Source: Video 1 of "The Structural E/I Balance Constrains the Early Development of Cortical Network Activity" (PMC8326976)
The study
The authors grow dissociated embryonic rat dorsal cortex neurons, mostly glutamatergic projection neurons, and add set proportions of GABAergic interneuron precursors from the medial ganglionic eminence of VGAT-Venus rats. They ask how interneuron proportion affects cell numbers, synaptic currents and network activity.

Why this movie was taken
It is an example of spontaneous activity in a T05 network (5 interneuron precursors added per 100 cortical cells), the lowest added proportion imaged, at 14 days in vitro. Cells are loaded with the calcium dye Fluo-4 AM, brighter when calcium rises. Methods: 20x lens, 1 image per second, 4 min sessions, in artificial cerebrospinal fluid without stimulation. Single greyscale panel. The frames look like difference images (each frame minus the one before), which the paper used to find active cells, so brightness would show change; the supplement does not confirm this. No clock or scale bar is visible in the two frames checked; playback speed is not stated.

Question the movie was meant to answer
When and where does calcium change across the field, and how are changes in different cells related in time?

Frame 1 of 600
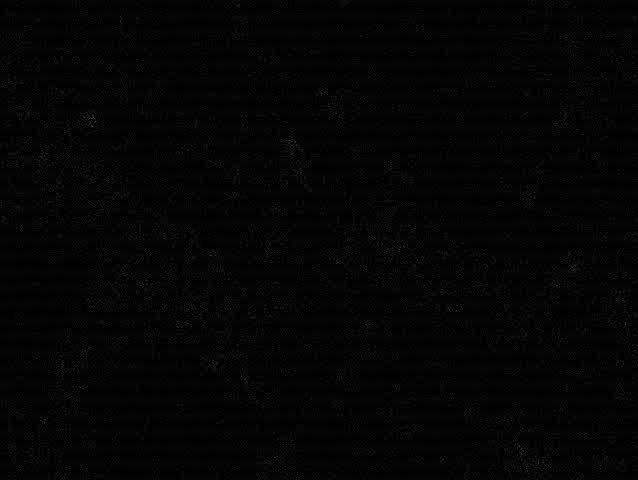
The network is between events: no cell body stands out with a changing calcium level, and only faint speckle, close to noise, marks patches that may be cell bodies or clusters. If these are difference images, as they appear to be, this means calcium is steady, not that cells are absent or their calcium is low.

The culture is a sheet of rat cortical neurons, mostly glutamatergic projection cells, that have wired themselves together over two weeks, with a small added share of GABAergic interneurons. When a neuron fires, voltage-gated channels (and NMDA receptors during strong synaptic drive) admit calcium, which binds Fluo-4 within a fraction of a second; pumps and exchangers then clear it over seconds. A one-second frame therefore reports bursts better than single spikes. Glia can load the dye too, usually giving slower signals.

In similar cultures, recurrent excitation recruits many neurons into a shared burst, ended by synaptic depression, potassium currents and inhibition. GABA is probably largely inhibitory by this age, though that switch varies between cultures. With no stimulus, the recording asks whether cells in this sparsely supplemented network fire alone, in local groups or together. Venus brightness, being constant, would cancel on subtraction, so interneurons cannot be picked out here.

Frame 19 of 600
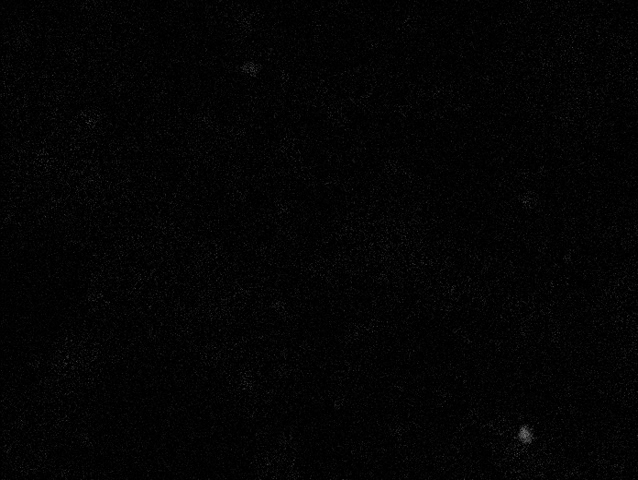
Single neurons, probably, are now having brief calcium events of their own, and the rest of the network is not recruited. Two cells near each other change first, one of them toward the right edge with a touching neighbour. A distant pair follows, the right-edge cell with a cell near the top, and then the top cell again with a newly active cell near the lower right, with near quiet between. The spots are compact and cell-body sized, and no front of activity spreads from them.

The right-edge cell and the top cell both recur. Their partners differ, so these pairings may be chance rather than a fixed shared drive. A recurring cell may fire from intrinsic pacemaker currents or from local synaptic input strong enough for a short burst. Too few of its targets probably reach threshold together for activity to spread, whether because excitation is weak or inhibition contains it; this movie cannot say which. Active glia remain possible, although most of these rises end within a second, which favours neurons. In the images after a clear rise, some of these cell bodies turn darker than their surroundings, so a bright spot is probably calcium rising and the dark mark its fall.

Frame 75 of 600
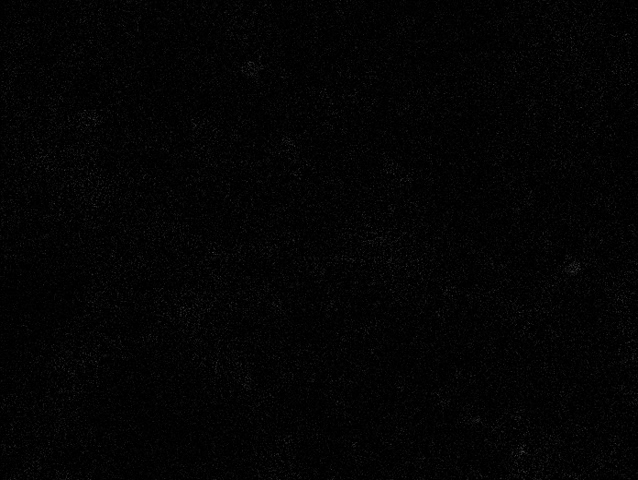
Two distant neurons keep firing through this quiet stretch, and the network as a whole does not join. The cell toward the right edge has several strong, brief calcium rises, the largest about 11 seconds before the end, and the cell near the top rises in the same one-second image in at least four of them, more weakly each time. The strong lower-right event is not repeated. By the end the right cell is nearly quiet, and only weak signals remain in its touching neighbour and in the top cell.

The rises last one image and the right soma then dips slightly below the surrounding speckle, as expected if a short burst of spikes lets calcium in and pumps begin to remove it within a second. The neighbour sometimes rises with the right cell and sometimes on its own, so it is probably a separate neuron in contact with it.

The two distant cells could share synaptic input or be linked through cells firing too little to detect. Few, if any, of their other targets follow, so the drive is apparently too weak to bring most of the network to threshold.

Brightly loaded cells also give more noise after subtraction, so the faintest recurring sites may not be real events.

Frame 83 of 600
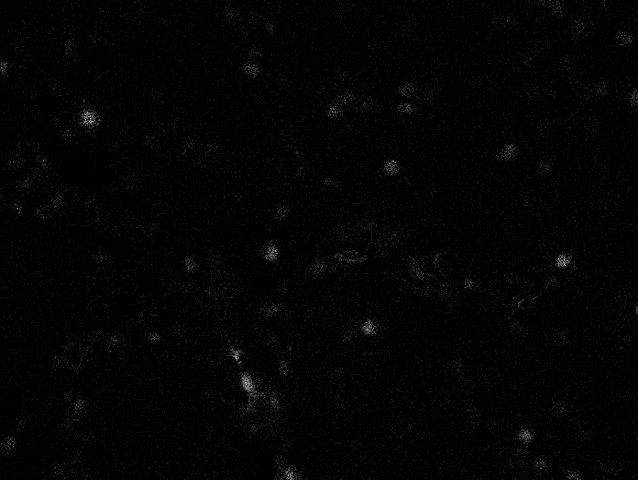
The network fires a shared burst: between one image and the next, calcium jumps in neurons across the whole field, from near quiet. Cell bodies, dense clusters and the neurites joining them all brighten together, with no visible front or leader, so recruitment is faster than the sampling. This fits recurrent glutamatergic excitation, with AMPA and NMDA receptors driving spikes and calcium entry; GABAergic inhibition did not prevent it.

The change then narrows to compact round spots at cell bodies, nearly all of which are still rising one second later, while neurites and some clusters go dark; by the third image only a minority still rise. Some former cluster sites fall below the background speckle, as expected when falling calcium is clipped to black. Thin neurites are therefore already clearing calcium while cell bodies, perhaps their nuclei, still fill. The late dimming means the rise is ending, not that calcium is back to baseline.

By the end the strongest rise is at an elongated, ragged site below centre, not at a round soma. It may be a process, neuronal or glial, that responds later than the cell bodies. The burst also shows that coupling here can recruit the network.

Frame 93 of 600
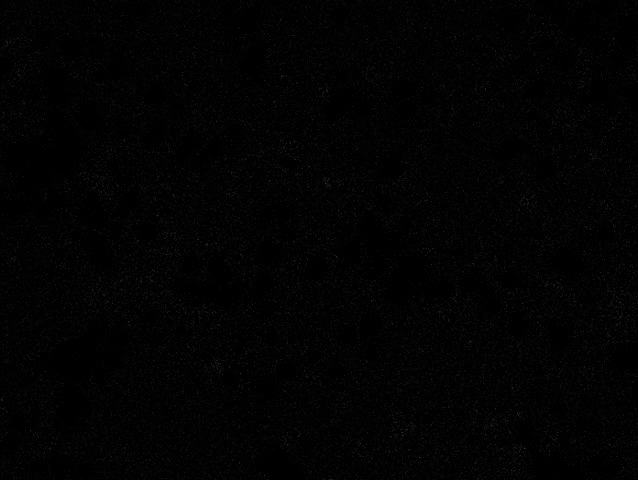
The network is recovering from its shared burst: calcium is now probably falling in the neurons that had just filled, and no new burst starts. Many cell bodies that brightened last time are now round patches darker than the background speckle, and several larger dark areas probably mark clusters. Steady, dye-filled cells should give at least as much speckle as their surroundings, so these holes fit falling calcium clipped to black. This strengthens the reading that bright spots are rises, and shows cell bodies joining the decline after neurites and clusters.

The fall is shared because the rise was shared, but each cell clears its own calcium, probably through plasma-membrane pumps, sodium-calcium exchange and uptake into the ER and mitochondria. The near-dark field is therefore not rest. The ragged site below centre is an exception: it keeps rising weakly for about two seconds while the cell bodies around it decline, and a second small spot to its left does so briefly. A late glial response or slow filling of a process would explain this.

Depressed synapses and calcium-activated potassium currents could be holding off another burst, but the movie does not show membrane voltage or synaptic state.

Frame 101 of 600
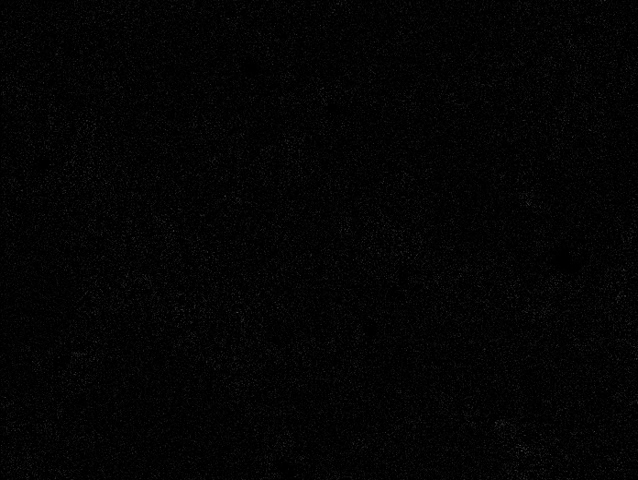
The neurons are finishing recovery from the shared burst: their calcium decline slows until, at most sites, it is lost in the noise. The dark patches at cell bodies and clusters shrink and refill with speckle over successive images, and no cell starts a new event. Fixed dark structures would not refill, so this supports reading the holes as falling calcium clipped to black.

The slowing is expected if pumps and exchangers remove calcium faster when there is more of it, giving a steep fall and then a shallow tail. If the movie spans the 4 min session, this stage lasts about three seconds, plausible for cell-body clearance and Fluo-4 unbinding. Cells do not finish together: a few patches stay dark longest, most clearly one toward the right edge, perhaps because those cells took in more calcium or clear it more slowly. Calcium may still be slightly above baseline elsewhere, since a slow drift would be hidden.

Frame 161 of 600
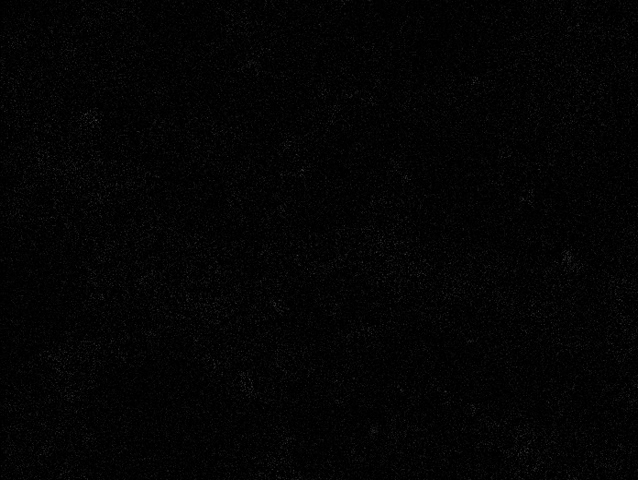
The network stays in its quiet interval after the shared burst, but single neurons resume firing within it. No neurites or clusters brighten again, and this lasts about 24 seconds, longer than the visible calcium decline. The top cell and the cell toward the right edge are silent at first, give faint rises after several seconds, and then fire repeatedly in the last ten. They rise together twice, weakly, and otherwise take turns, ending with a strong rise in the right cell and one in the top cell about a second later.

The early silence fits cells and synapses still recovering from the burst. Slow refilling of depleted vesicle pools, lingering potassium currents or inhibition could prolong the network's silence after single cells can fire, or the network may be excitable but lack a strong enough trigger; the movie cannot separate these.

The last dark patches have refilled. The one toward the right edge now carries slightly more speckle than its surroundings between its events, as expected of a dye-filled cell with steady calcium, which further supports falling calcium as the cause of the holes. Most other faint patches are probably noise from well-loaded cells.

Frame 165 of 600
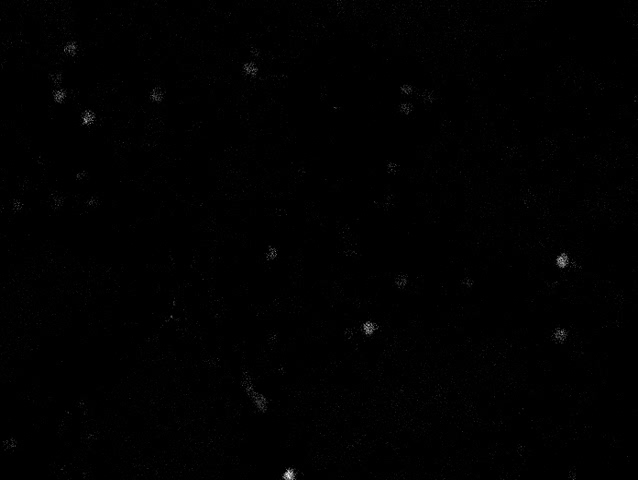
The network fires a second shared burst: from near quiet, calcium rises within one image interval in cell bodies, clusters and neurites across the whole field. No leader or travelling front is resolved. It comes about 34 seconds after the first burst, so the intervening silence was reversible. Enough excitability and transmitter release had returned for recurrent excitation to ignite again, though the trigger remains unseen.

The rise again outlasts itself in cell bodies, but this time only in a scattered minority and for about a second, so this burst is probably shorter than the first, in which nearly all cell bodies kept filling. Clusters and neurites go dark, probably because their calcium has levelled off or is falling. Most of the late cells were already strongly recruited, so they are probably still filling rather than joining late. Longer firing, or slow calcium spread through the soma and into the nucleus, could explain this. One lies at the site toward the right edge that was slow to refill earlier, suggesting slower calcium handling there. That both bursts follow the same sequence points to a repeatable network event.

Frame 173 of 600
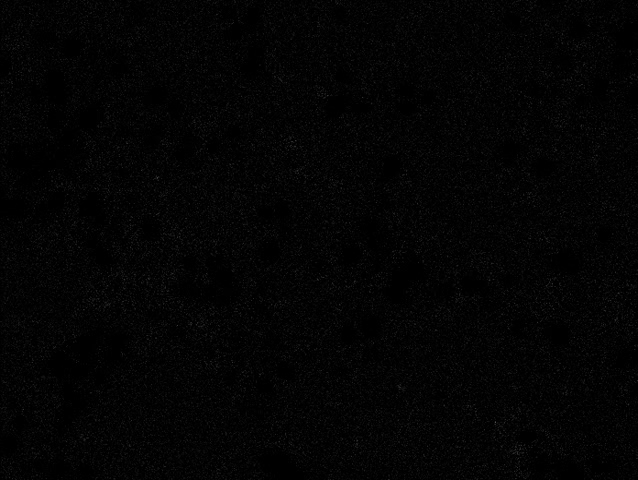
The network is recovering from its second shared burst, and calcium is now probably falling in the same neurons that had just filled. Most cell bodies that were still brightening, including the strong one toward the right edge, now sit within round holes in the speckle, which ties each hole to a cell that had a calcium rise.

The field first goes almost wholly dark, darker than at quiet, suggesting that calcium is falling even in the neurite mesh. Speckle then returns between the cells while cell bodies and clusters stay dark, and the broader dark areas shrink. Thin neurites, with more membrane per volume, probably clear first and somata later, as after the first burst.

The elongated site below centre differs again: as other cells stop, a weak rise continues at its upper end and just beyond it. The same site outlasted the first burst, so this is probably a reproducible slow response, neuronal or glial, rather than noise. It soon fades and recruits no others, so nothing yet suggests another burst.

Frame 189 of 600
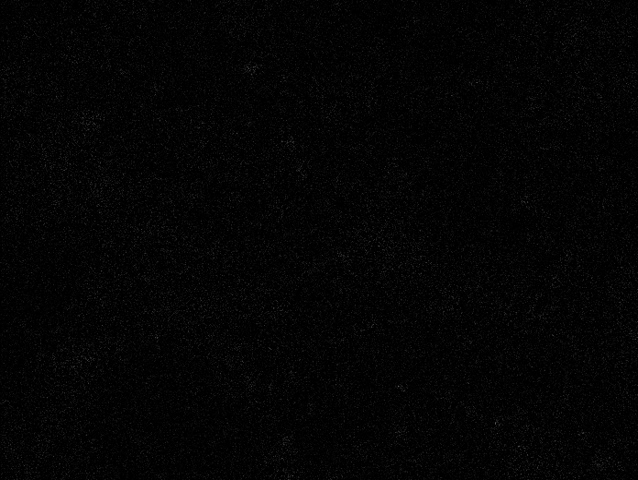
The neurons are finishing recovery from their second shared burst, and the network settles back into quiet without a new event. Calcium decline slows below detection at most cell bodies first: their dark holes shrink and refill with speckle, leaving only a few patches, the clearest again toward the right edge, before that one fades too. If this is the same site that lagged after the first burst, slower clearance there is probably a property of that cell or group, not chance. About half of the cell bodies have refilled by five seconds after the burst began, against seven to eight after the first. The first rise lasted longer, so its cells began clearing later and probably carried more calcium.

Several sites that were dark, including clusters on the left, now carry slightly more speckle than their surroundings, as expected of dye-filled cells with nearly steady calcium. No cell shows a clear rise above noise. Calcium clearance thus looks nearly complete, but synapses may still be recovering, which this signal cannot show.

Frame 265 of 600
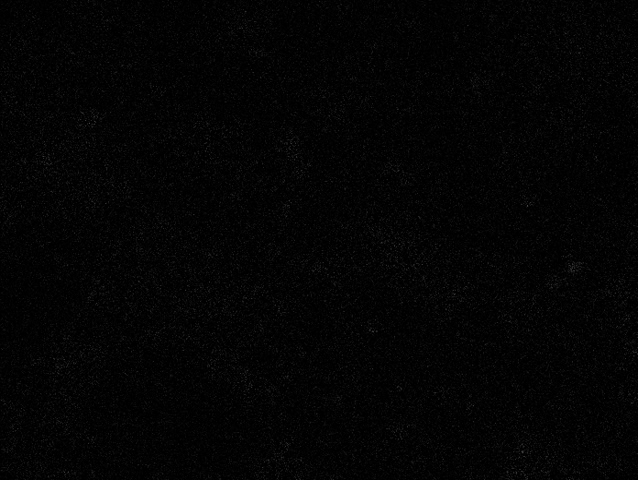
Two distant neurons are firing repeatedly, and often together, between network bursts. Starting about 14 seconds after the burst began, the cell toward the right edge and the cell near the top rise in the same one-second image at least five times over this stretch, strongly in both in two of them. Each also rises alone at other times. The right soma tapers into a thin process that faintly brightens too, which favours a neuron over glia, and the rises usually last a single image, as short bursts of spikes would.

This many coincidences are hard to ascribe to chance. The two cells may share a synaptic input, be connected, or be linked through cells firing too little to detect; intrinsic firing could still account for the separate events. Either way, the rest of the network is not recruited, so even strong paired firing does not by itself set off a burst.

About 41 seconds have passed since the second burst began, longer than the 34 seconds between the first two. Bursts therefore do not follow a strict clock, and ignition probably depends on chance convergence of inputs as well as recovery.

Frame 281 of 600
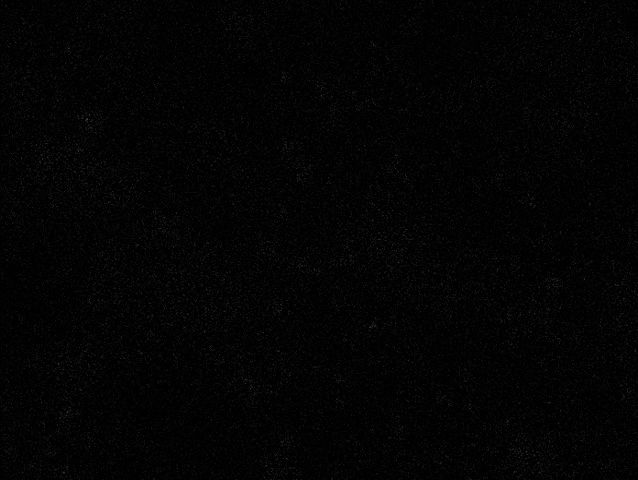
The same two distant neurons keep firing together, while the rest of the network stays out. The cell toward the right edge and the cell near the top gain calcium within the same image interval, continue more weakly into the next, go quiet, then rise together again; by the end both are quiet. If the movie spans the 4 min session, the events are about four seconds apart. With the earlier pairings, chance now looks less likely. A shared input, a direct connection or a chain through cells firing too little to detect could link them; one-second sampling cannot show who leads.

During the weaker second step, the right cell's rise shrinks to a compact core, while the top cell's looks faintly ring-like, so calcium may fill different compartments at different rates.

A faint patch beside the right cell precedes each pair of rises, but it is near noise and cannot be called a trigger. Coordinated firing in two cells still does not ignite a network burst.

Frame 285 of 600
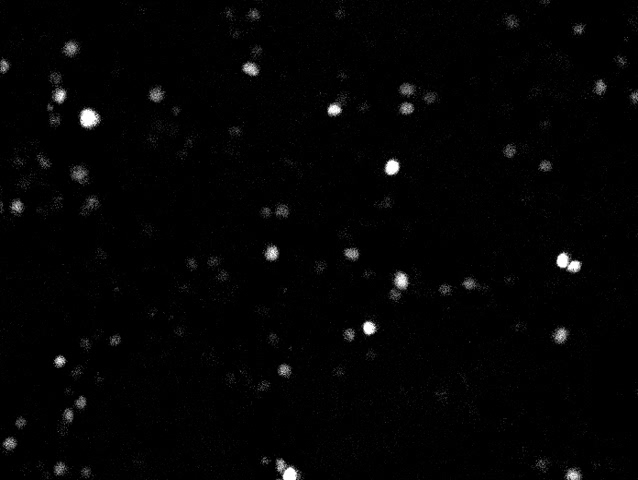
The network fires a third shared burst: calcium jumps within one image interval in cell bodies, clusters and neurites across the field, again with no visible leader. About 48 seconds have passed since the second burst, against 34 before it, so burst timing is irregular. The two linked cells fired together two seconds earlier, so they may have contributed, but they fire together so often that one pairing before a burst is weak evidence. Near quiet just beforehand and the one-second sampling leave the trigger unknown.

Calcium then keeps rising in many cell bodies, strongly in a few, including a touching pair toward the right edge. Several neurons that showed tapering somata and processes now show only a round core. This strengthens the idea that calcium reaches the deep soma, probably the nucleus, by slower diffusion, although saturation exaggerates soma size at the peak. Clusters and neurites go dark, so their calcium has probably levelled off or begun falling.

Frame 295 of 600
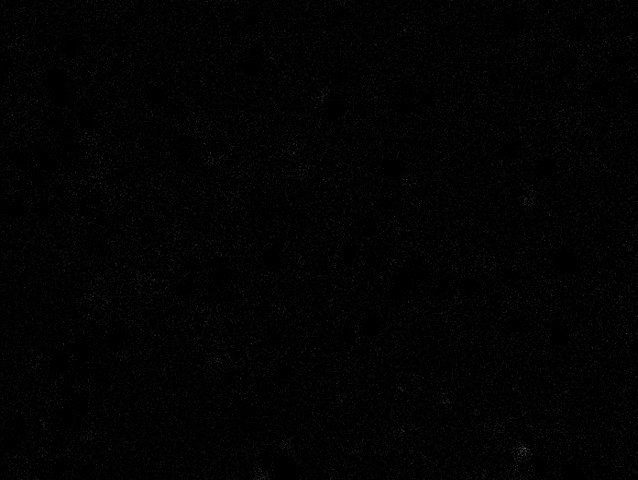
The network is recovering from its third shared burst, and calcium is now probably falling in the neurons that had just filled. The field first goes almost wholly dark, below its resting speckle, as cell bodies and the neurite mesh decline together. Speckle then returns between the cells, while round holes remain at many of the brightest cell bodies, including the touching pair toward the right edge. The order, neurites first and somata later, matches both earlier recoveries, so clearance seems to depend on each compartment's geometry and pumps more than on the particular burst.

As the other cells stop, a rise appears at the site below centre that also outlasted the first two bursts, and it grows for a second image before fading. Three recurrences make noise unlikely and suggest a reproducible slow response, perhaps glial, or slowly filling neuronal processes. It recruits no others. By the end, a faint patch near the lower right is brighter than its usual noise, probably a weak calcium rise.

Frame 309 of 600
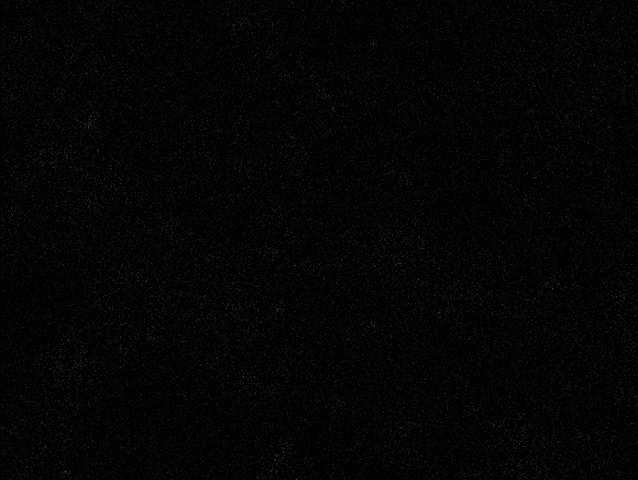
The neurons are finishing recovery from their third shared burst, and the network returns to quiet without a new burst. Calcium decline slows below detection at most cell bodies: the round holes, including those at the touching pair toward the right edge, shrink and refill with speckle. About half have refilled by five seconds after the burst began and nearly all by eight. That matches the second recovery and is quicker than the first, whose rise lasted longest. Clearance therefore looks reproducible once the amount and duration of filling are allowed for.

One cell near the lower right goes the other way. Its weak, compact signal, about twice its usual noise, persists while the others finish clearing, then drops back. A merely well-loaded cell should have kept a constant noise level, so this was probably a real, small calcium rise. It could be a few spikes, a late response to the burst or a slow glial signal. No neighbour follows. Because this cell gains calcium during recovery, the burst's aftermath does not silence every cell, though synapses may still be too depressed to spread activity.

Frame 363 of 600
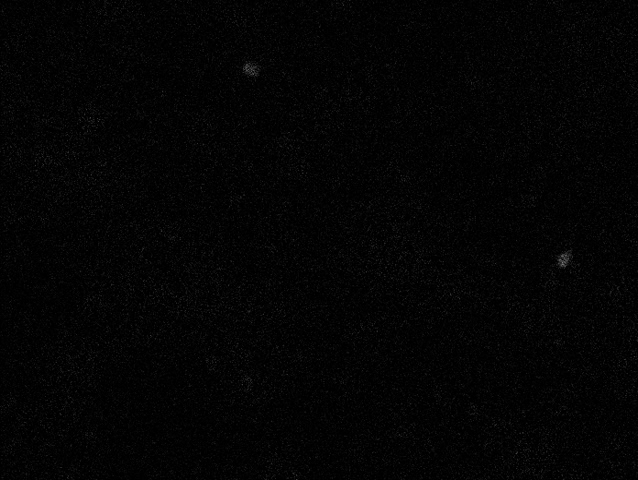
Single neurons are again firing between network bursts, and the partnership between the top cell and the cell toward the right edge looks real but loose. The top cell first gains calcium while the right cell stays quiet. Both then rise together, the right one more weakly. The top cell fires once without its partner and the right cell, a second later, with at most a trace in the top cell. They rise together three more times, about three and two seconds apart, the last strongly in both. A shared input that does not always bring both to threshold would explain this better than a tight one-to-one connection, though a few undetected spikes are possible.

Earlier, a weak rise sits mainly just beside the right cell, probably in its touching neighbour, so the two can be active separately. Between the paired events, a cell near the lower left corner, with a short process, fires once without either partner.

No network burst follows. About 32 seconds have passed since the third began, so this sparse firing, which has become denser toward the end, may be returning as excitability recovers.

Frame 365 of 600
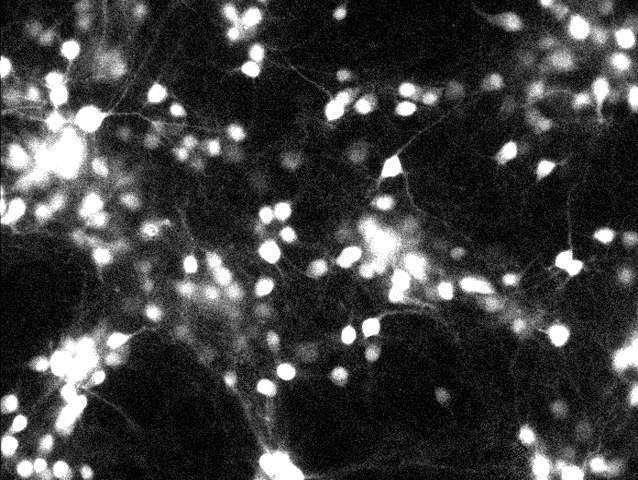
The network fires a fourth shared burst: calcium rises within one image interval in cell bodies, clusters and neurites across the field, again with no visible leader. It comes about 33 seconds after the third, giving intervals of roughly 34, 48 and 33 seconds. Sparse firing did return as excitability recovered, and recurrent excitation has now ignited again.

This time the top cell and the cell toward the right edge rise together in the image just before the burst, while the rest is near quiet. They may help trigger it, or simply be excitable cells that reach threshold first as shared drive builds. Earlier paired rises without a burst show that their firing is not sufficient. Both, and the right cell's touching neighbour, join the burst.

One less saturated cell on the left brightens as a ring around a darker centre, as it did less clearly in the third burst. This fits calcium entering the cytoplasm before the nucleus, though one cell is weak evidence.

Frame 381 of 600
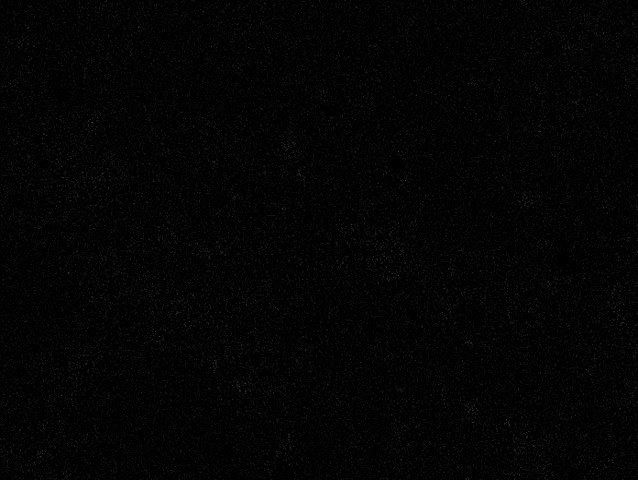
The network is recovering from its fourth shared burst: calcium is probably falling almost everywhere at once, then the fall slows toward baseline. The field first goes darker than resting speckle, with no visible stage of scattered cell bodies still filling, unlike after earlier bursts. Firing may have been briefer, or the burst may simply have started earlier within its sampling interval.

As the neurons decline, a weak rise appears below centre, at the site that outlasted all three earlier bursts. Its ragged, branching shape lies between bright cell bodies rather than on one, which favours a glial process responding to the burst, perhaps to released glutamate, though dendrites remain possible. A thin neurite-like segment near the touching pair toward the right edge also changes faintly.

Speckle later returns across clusters and neurites. Small holes remain at a few strongly recruited somata, including the tapered neuron above centre and the touching pair, so these finish clearing last.

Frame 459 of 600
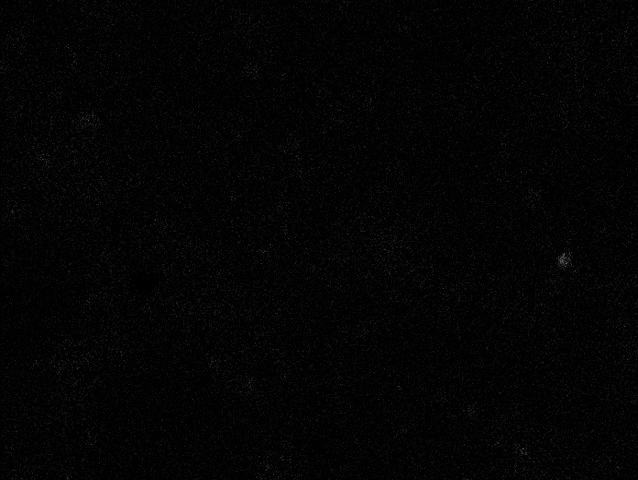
Single cells are active again while the network as a whole stays out. The top cell gains calcium first, alone, about 10 seconds after the fourth burst began, and repeats. Later it and the cell toward the right edge rise together about five times, mostly weakly, and each also rises alone; at the end the right cell rises strongly by itself. Its touching neighbour also has one strong rise of its own. The link stays loose, as a shared but unreliable input would make it.

A round cell on the left behaves differently. Its calcium climbs over several images, peaks about 21 seconds after the burst began, and is still creeping up afterwards. Its site turns into a dark hole only about 14 seconds after that peak, with no second rise between. Its calcium therefore stayed high far longer than in the neurons, which start to clear within a second or two. This cell also showed little rise of its own in the network bursts. Such a slow, long event outside the bursts fits an astrocyte better than a spiking neuron; astrocyte calcium events imaged with Fluo-4 in rat cortex last about 25 seconds (PMC387267). Cell type is not marked here, so this stays probable.

The right cell's faint ring during one pairing fits calcium entering cytoplasm before nucleus.

About 38 seconds have passed since the fourth burst began, and none of this activity has ignited another.

